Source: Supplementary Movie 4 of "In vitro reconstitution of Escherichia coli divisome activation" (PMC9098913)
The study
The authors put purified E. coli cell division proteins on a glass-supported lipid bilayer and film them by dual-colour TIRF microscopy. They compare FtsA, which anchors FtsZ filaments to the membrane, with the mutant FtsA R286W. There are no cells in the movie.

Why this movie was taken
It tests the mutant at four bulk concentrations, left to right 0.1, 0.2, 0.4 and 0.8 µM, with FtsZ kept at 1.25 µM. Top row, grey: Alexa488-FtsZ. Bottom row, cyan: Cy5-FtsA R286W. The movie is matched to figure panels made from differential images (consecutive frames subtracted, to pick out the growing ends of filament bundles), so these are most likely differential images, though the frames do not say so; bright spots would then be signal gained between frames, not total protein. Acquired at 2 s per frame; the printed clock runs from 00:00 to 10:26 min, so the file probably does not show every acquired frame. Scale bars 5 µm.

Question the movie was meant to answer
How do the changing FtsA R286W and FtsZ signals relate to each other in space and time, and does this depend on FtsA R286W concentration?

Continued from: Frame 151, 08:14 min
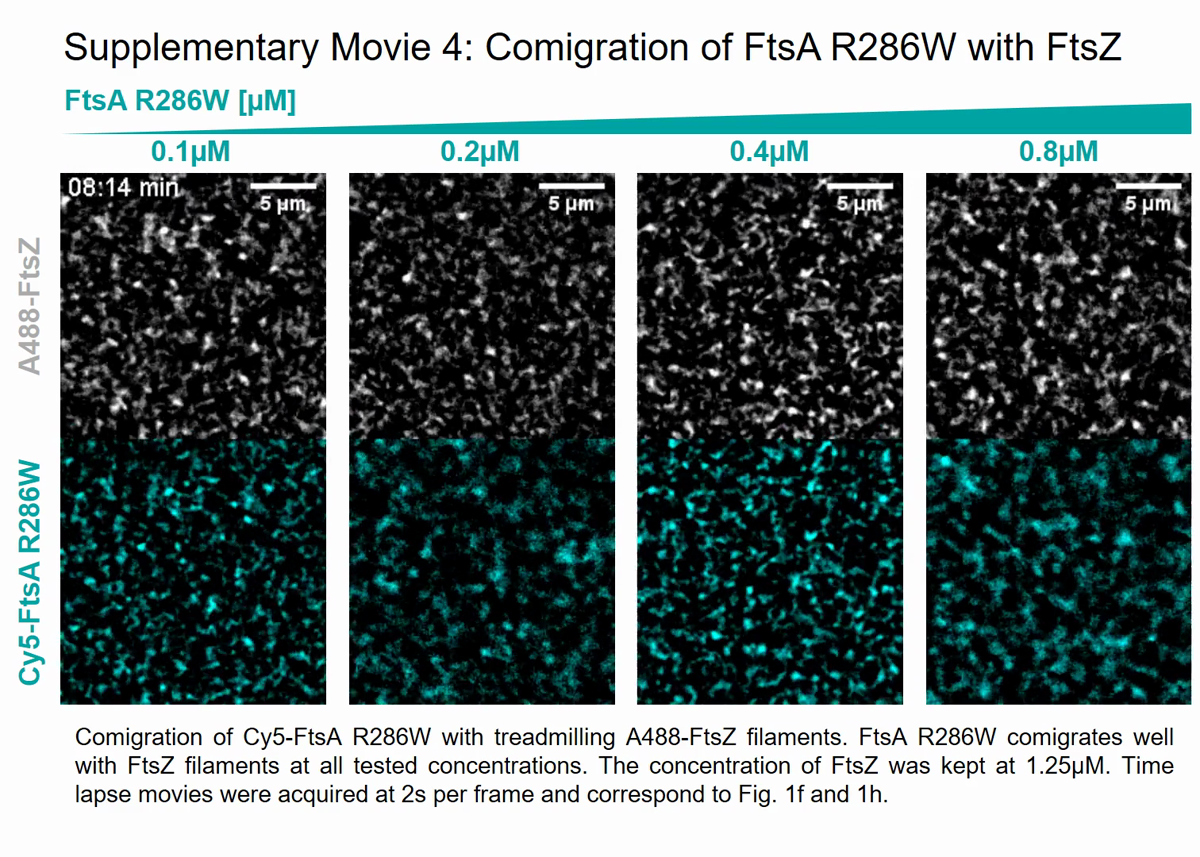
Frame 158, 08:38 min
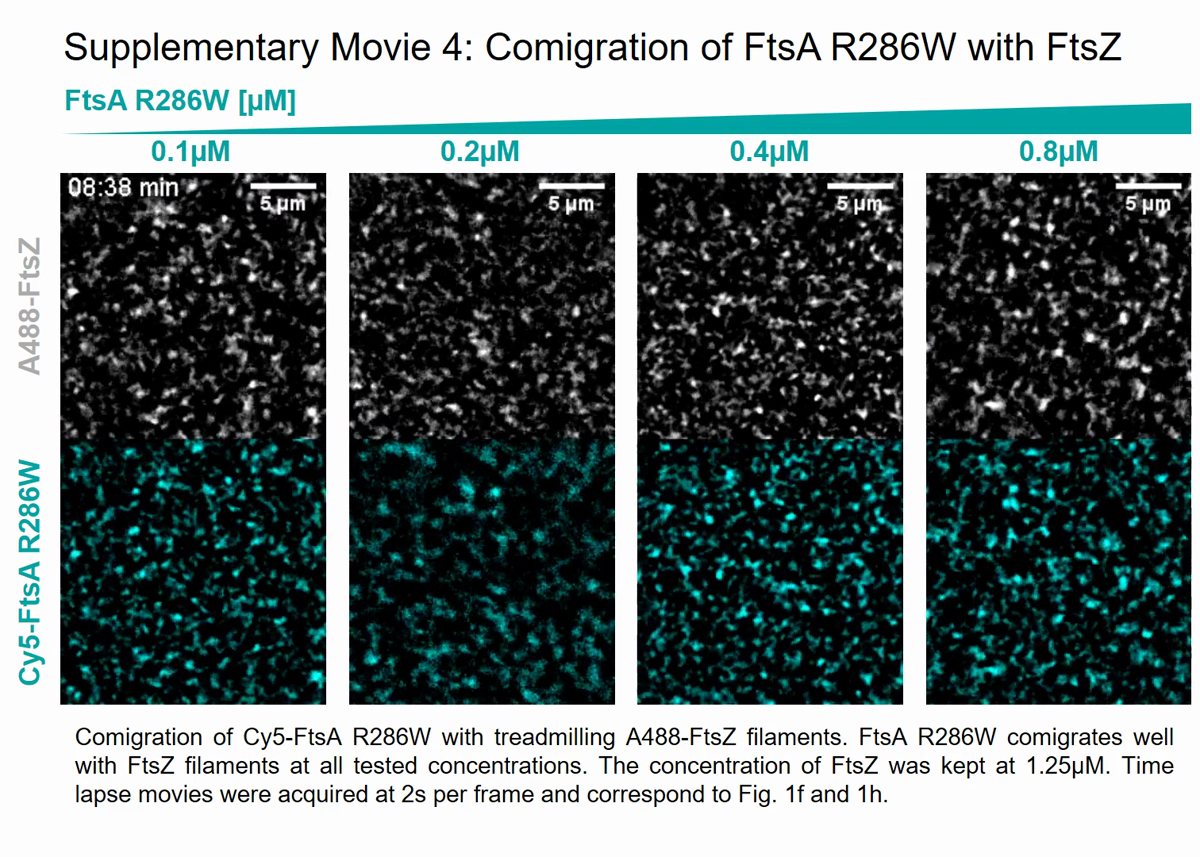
FtsZ and FtsA R286W keep exchanging through 518 s, and their pairing at 0.8 µM is now easier to see. FtsA R286W gain there surges across the field by 500 s, with FtsZ gain also strong, then settles by 508 s into fine, separate patches that stay crisp to 518 s. The soft texture of the preceding minutes has gone while bulk concentration is unchanged, and the unsubtracted companion movie shows the FtsA R286W bundles snapping into focus at the same time. The softness therefore reflected focus and not anchor crowding the bilayer between filaments. At 0.2 µM the anchor stays hazy.

At 508 and 510 s, both proteins at 0.8 µM gain in a central branched cluster and along a slanted streak near it. The cluster loosens first, while the streak still stands out in both at 514 s and more in FtsA R286W than FtsZ by 518 s. At 518 s they share a different, thin slanted segment. Matching shapes that rise and fade nearly together fit anchors binding tails on newly added polymer and leaving as it turns over, even at the highest concentration.

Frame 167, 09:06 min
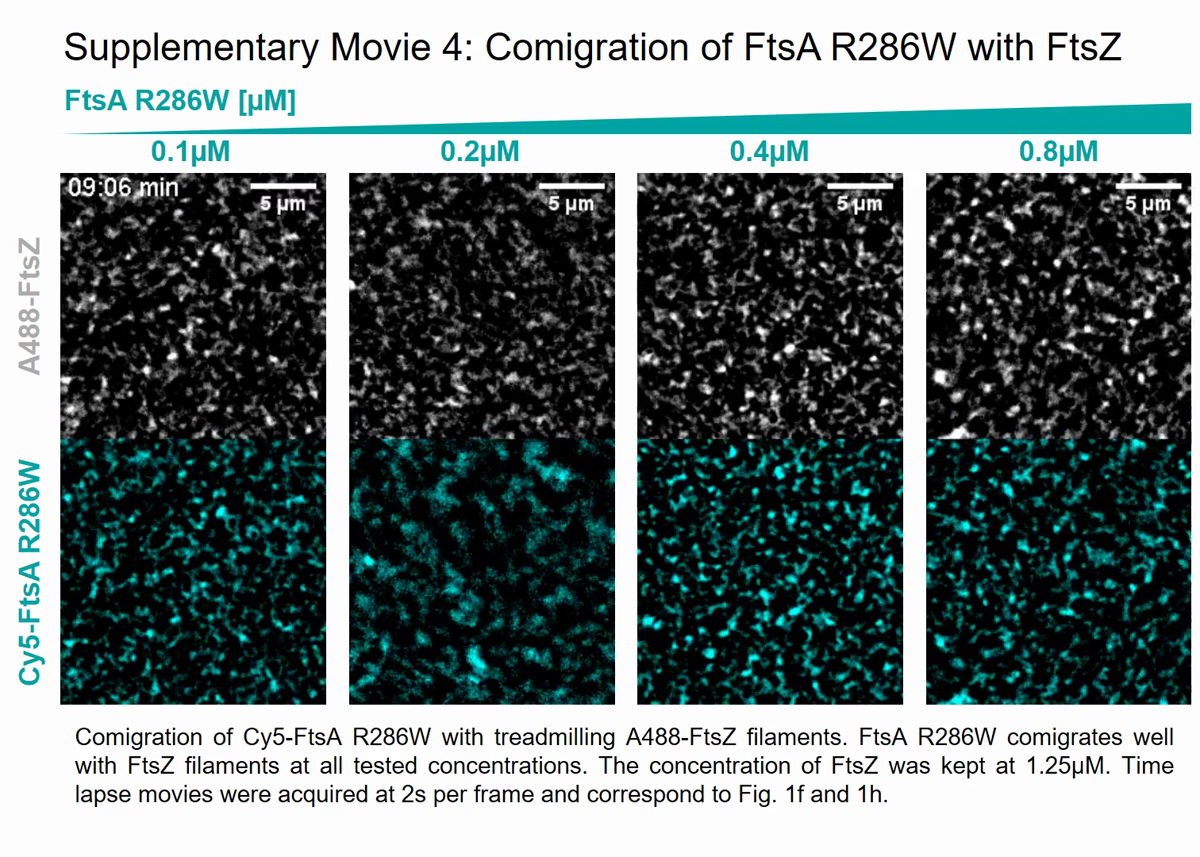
FtsZ and FtsA R286W keep exchanging to 546 s, and at 0.8 µM both proteins gain in the same irregular, branched cluster, one to two micrometres across, at 534 and 536 s. It changes shape but still stands out in both at 540 s. The shared outline is stronger evidence than matching spots that the anchor joins the same growing polymer, probably at a junction of several bundles where new tails become available.

Another site at 0.8 µM, at the edge of the field, gains strongly in both at 540 and 546 s, and so does a compact patch near it. Gain in the two proteins is therefore well matched from site to site here, as expected if FtsZ tails set where the anchor lands.

FtsA R286W at 0.2 µM stays hazy, with stronger clusters by 546 s, while 0.8 µM stays crisp, so texture still does not follow concentration.

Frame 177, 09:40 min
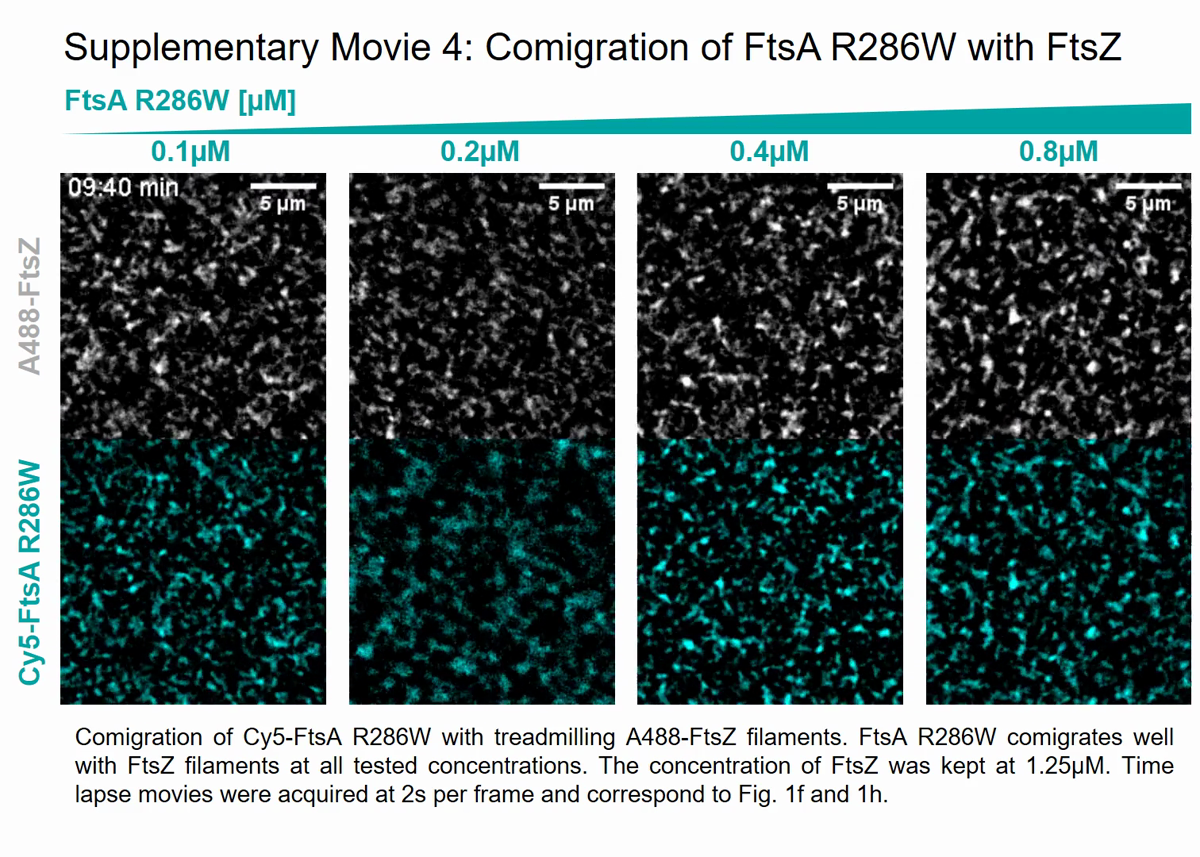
FtsZ and FtsA R286W keep turning over to 580 s, and 0.2 µM gives good evidence that the anchor's hazy gain still follows FtsZ. At 570 and 574 s, FtsZ gains in a compact cluster, and FtsA R286W gains in a similar one about 1.5 µm away, displaced the same way both times. At 570 s a second FtsZ site has a brighter FtsA R286W partner with the same offset. By 580 s the first pair is fading and the second has gone. An anchor lagging behind differently oriented bundles should be displaced in different directions, so a shared offset means channel misalignment.

At 0.8 µM, the strong clusters of 546 s are gone, and by 580 s both proteins gain together at two other compact sites, probably where bundles offer fresh tails. At 0.4 µM, FtsZ gains along a flat streak a few micrometres long, and FtsA R286W gains along the same line, patchily in places but about as prominently. Pairing thus persists across the range.

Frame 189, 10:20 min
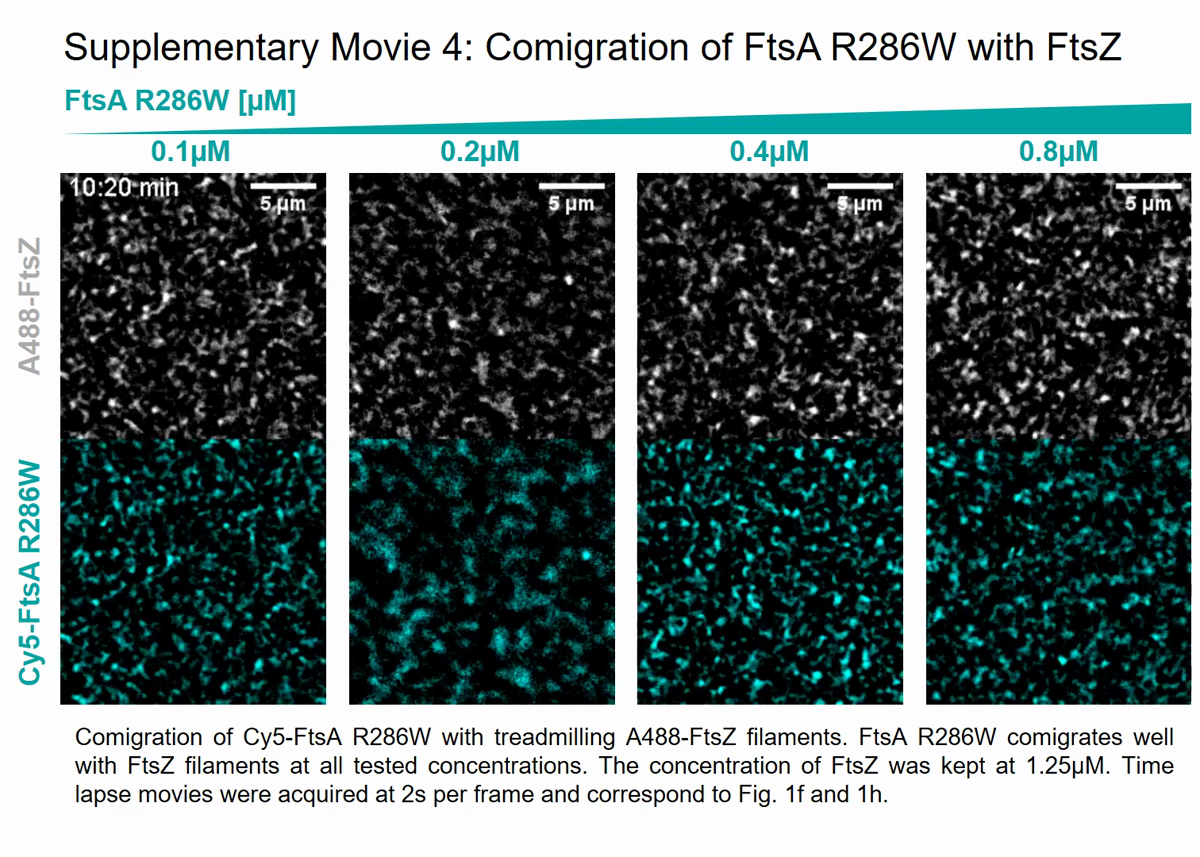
FtsZ and FtsA R286W still turn over past ten minutes, so GTP probably still drives assembly and loss. At 0.1 µM, gain in both proteins is sparser by 612 s and denser again by 620 s, when a short slanted FtsZ streak has an FtsA R286W counterpart. The dip is shared by both channels, reverses within seconds and coincides with a sharpening and small shift of the field in the unsubtracted companion movie, so it reflects focus and not GTP exhaustion.

At 0.2 µM, FtsZ gains in compact clusters at 600, 606 and 620 s, at different places, and hazy FtsA R286W patches lie about 1.5 µm away, always to the same side. That again means channel misalignment, not a lagging anchor.

Across the range, the anchor keeps gaining where FtsZ gains, and averaged over the field its gain advances with that of FtsZ at roughly 35 to 50 nm/s, with no lasting trend over eightfold concentration. This is comigration, as the caption reports, and it fits R286W continually rebinding tails on new polymer, perhaps because weak self-association keeps it exchangeable.

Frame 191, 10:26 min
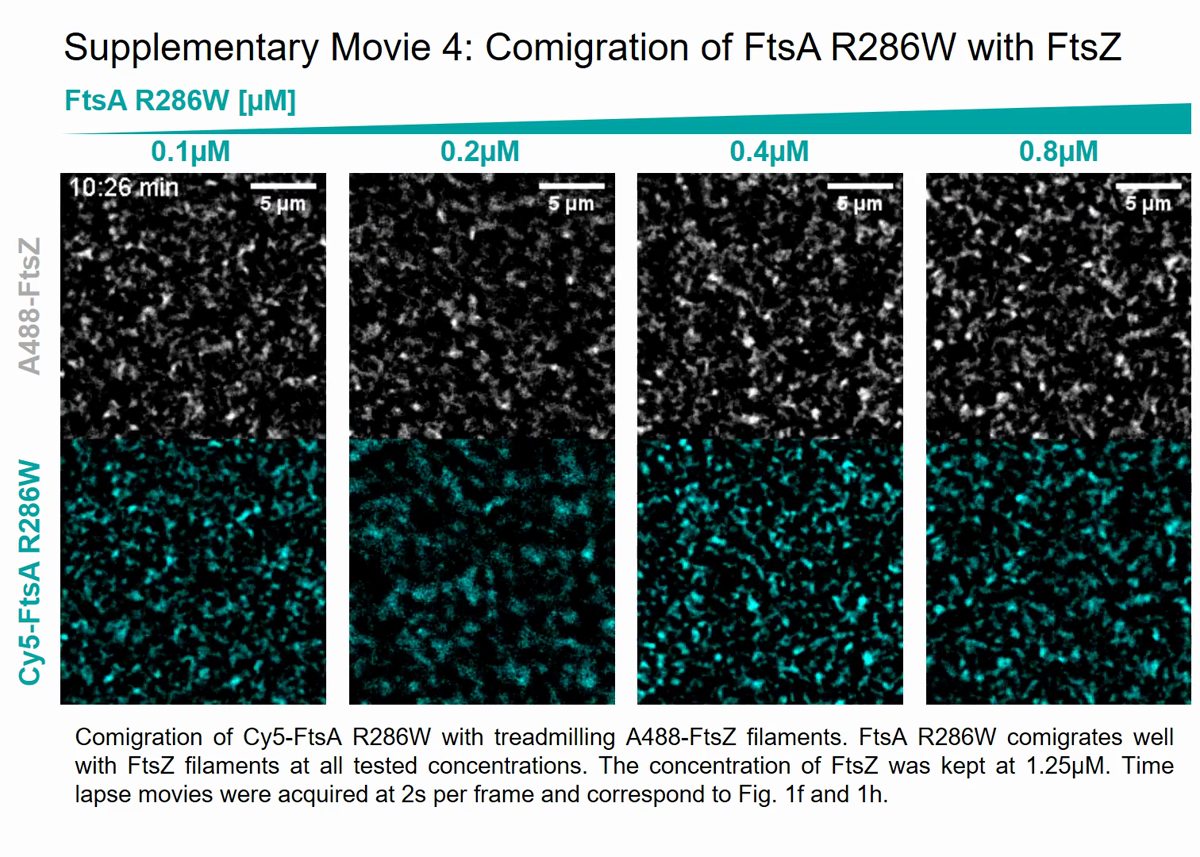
FtsZ and FtsA R286W end the movie still turning over: the sites of gain are nearly unchanged from 620 to 622 s, and about half of the pattern remains at 626 s, as expected over so short a time.

At 0.2 µM, the anchor's hazy gain is closely tied to FtsZ. Two broad FtsZ clusters at 620 and 622 s each have an FtsA R286W counterpart displaced by about 1.5 µm in the same direction. By 626 s one pair has faded and the other is still present. A compact pair with that offset appears at about 616 s and stays put to the end, perhaps one particle or bundle landing, since a single arrival would persist about that long in these maps. A fixed offset over changing sites means channel misalignment.

At 0.4 µM, two compact sites are shared at 626 s almost without displacement. With each field's fixed offset removed, the two gain patterns match best at the same time point in all four fields. Any delay of the anchor is about 1 s at 0.1 and 0.4 µM and less at 0.2 and 0.8 µM, below the frame interval and not ordered by concentration, so it may only be channel timing. The anchor therefore keeps pace with FtsZ at low and high concentration.

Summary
FtsZ uses GTP to treadmill, adding subunits at one filament end and losing them at the other. FtsA R286W tethers those filaments to the bilayer by binding FtsZ tails. The system was already assembled at 00:00. The frames are differential images: they match frame-to-frame gain in the unsubtracted companion movie of the same fields (Supplementary Movie 3), summed over roughly 10 s. FtsZ and FtsA R286W redrew most sites of gain within about 10 s at all four concentrations, as fast as such maps can show, and were still doing so at 10:26, so GTP probably lasted. Both gained in the same shapes: a loop at 0.8 µM (168 to 178 s), a streak at 0.4 µM (418 s), slanted streaks at 0.1 µM (468 s) and branched clusters at 0.8 µM (508 to 510 and 534 to 540 s). Averaged over each field, gain in both proteins advanced together at roughly 30 to 45 nm/s. The anchor probably rebinds as new polymer exposes tails and leaves as it disassembles. Field-wide surges at 0.8 µM (near 12 s, 144 to 150 s and 500 s) coincide with focus changes in the companion movie, so they are not recruitment.

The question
The movie answers yes: FtsA R286W comigrates with FtsZ at every concentration. In space, once a fixed channel offset is removed (0.4 µm at 0.1 and 0.4 µM, 1.5 µm at 0.2 µM, none at 0.8 µM), FtsZ and FtsA R286W gain correlate at about 0.75, 0.64, 0.71 and 0.77 from low to high concentration. In time, the match is best at zero delay; any lag is about 1 s or less and not ordered by concentration. FtsA R286W gain also follows earlier FtsZ gain outward at about 45, 31, 40 and 39 nm/s, matching FtsZ itself (45, 32, 42 and 39 nm/s) and reported treadmilling speeds (PMC5979038). There is no concentration trend; the lower value at 0.2 µM worsens as that channel drifts out of focus. By contrast, in the wild-type FtsA movie (Supplementary Movie 2) the correlation falls from about 0.5 at 0.1 and 0.2 µM to about 0.2 at 0.4 and 0.8 µM, and at 0.8 µM no travelling FtsA gain is detectable. The mutant therefore keeps following FtsZ at concentrations where wild type does not. These are field averages; single sites rarely last long enough to track.

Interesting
Scattered gain hides an ordered network. The companion movie shows curved bundles and rings, and at 0.2 µM some bundles rich in both proteins stay in place for ten minutes while gain flickers around them. They may be overlapping filaments that treadmill without net movement, or stalled polymer. Confidence is high that they persist, low on why. Photobleaching them would separate exchange from stalling.

Wild type and mutant part company at high anchor concentration. R286W forms arcs on lipid where wild type closes into mini-rings (PMC11323482), so weaker or shorter assemblies may keep it exchangeable, while wild type may coat the membrane. Confidence is moderate. Single-molecule dwell times at matched membrane density would test it.

At 0.1 µM, total FtsZ and FtsA R286W signal in the companion movie rises by about a fifth over ten minutes, which subtraction conceals. Scarce anchor may still be loading the membrane there, although focus or display scaling could contribute. Confidence is low; calibrated raw intensities from the moment of addition would test it.

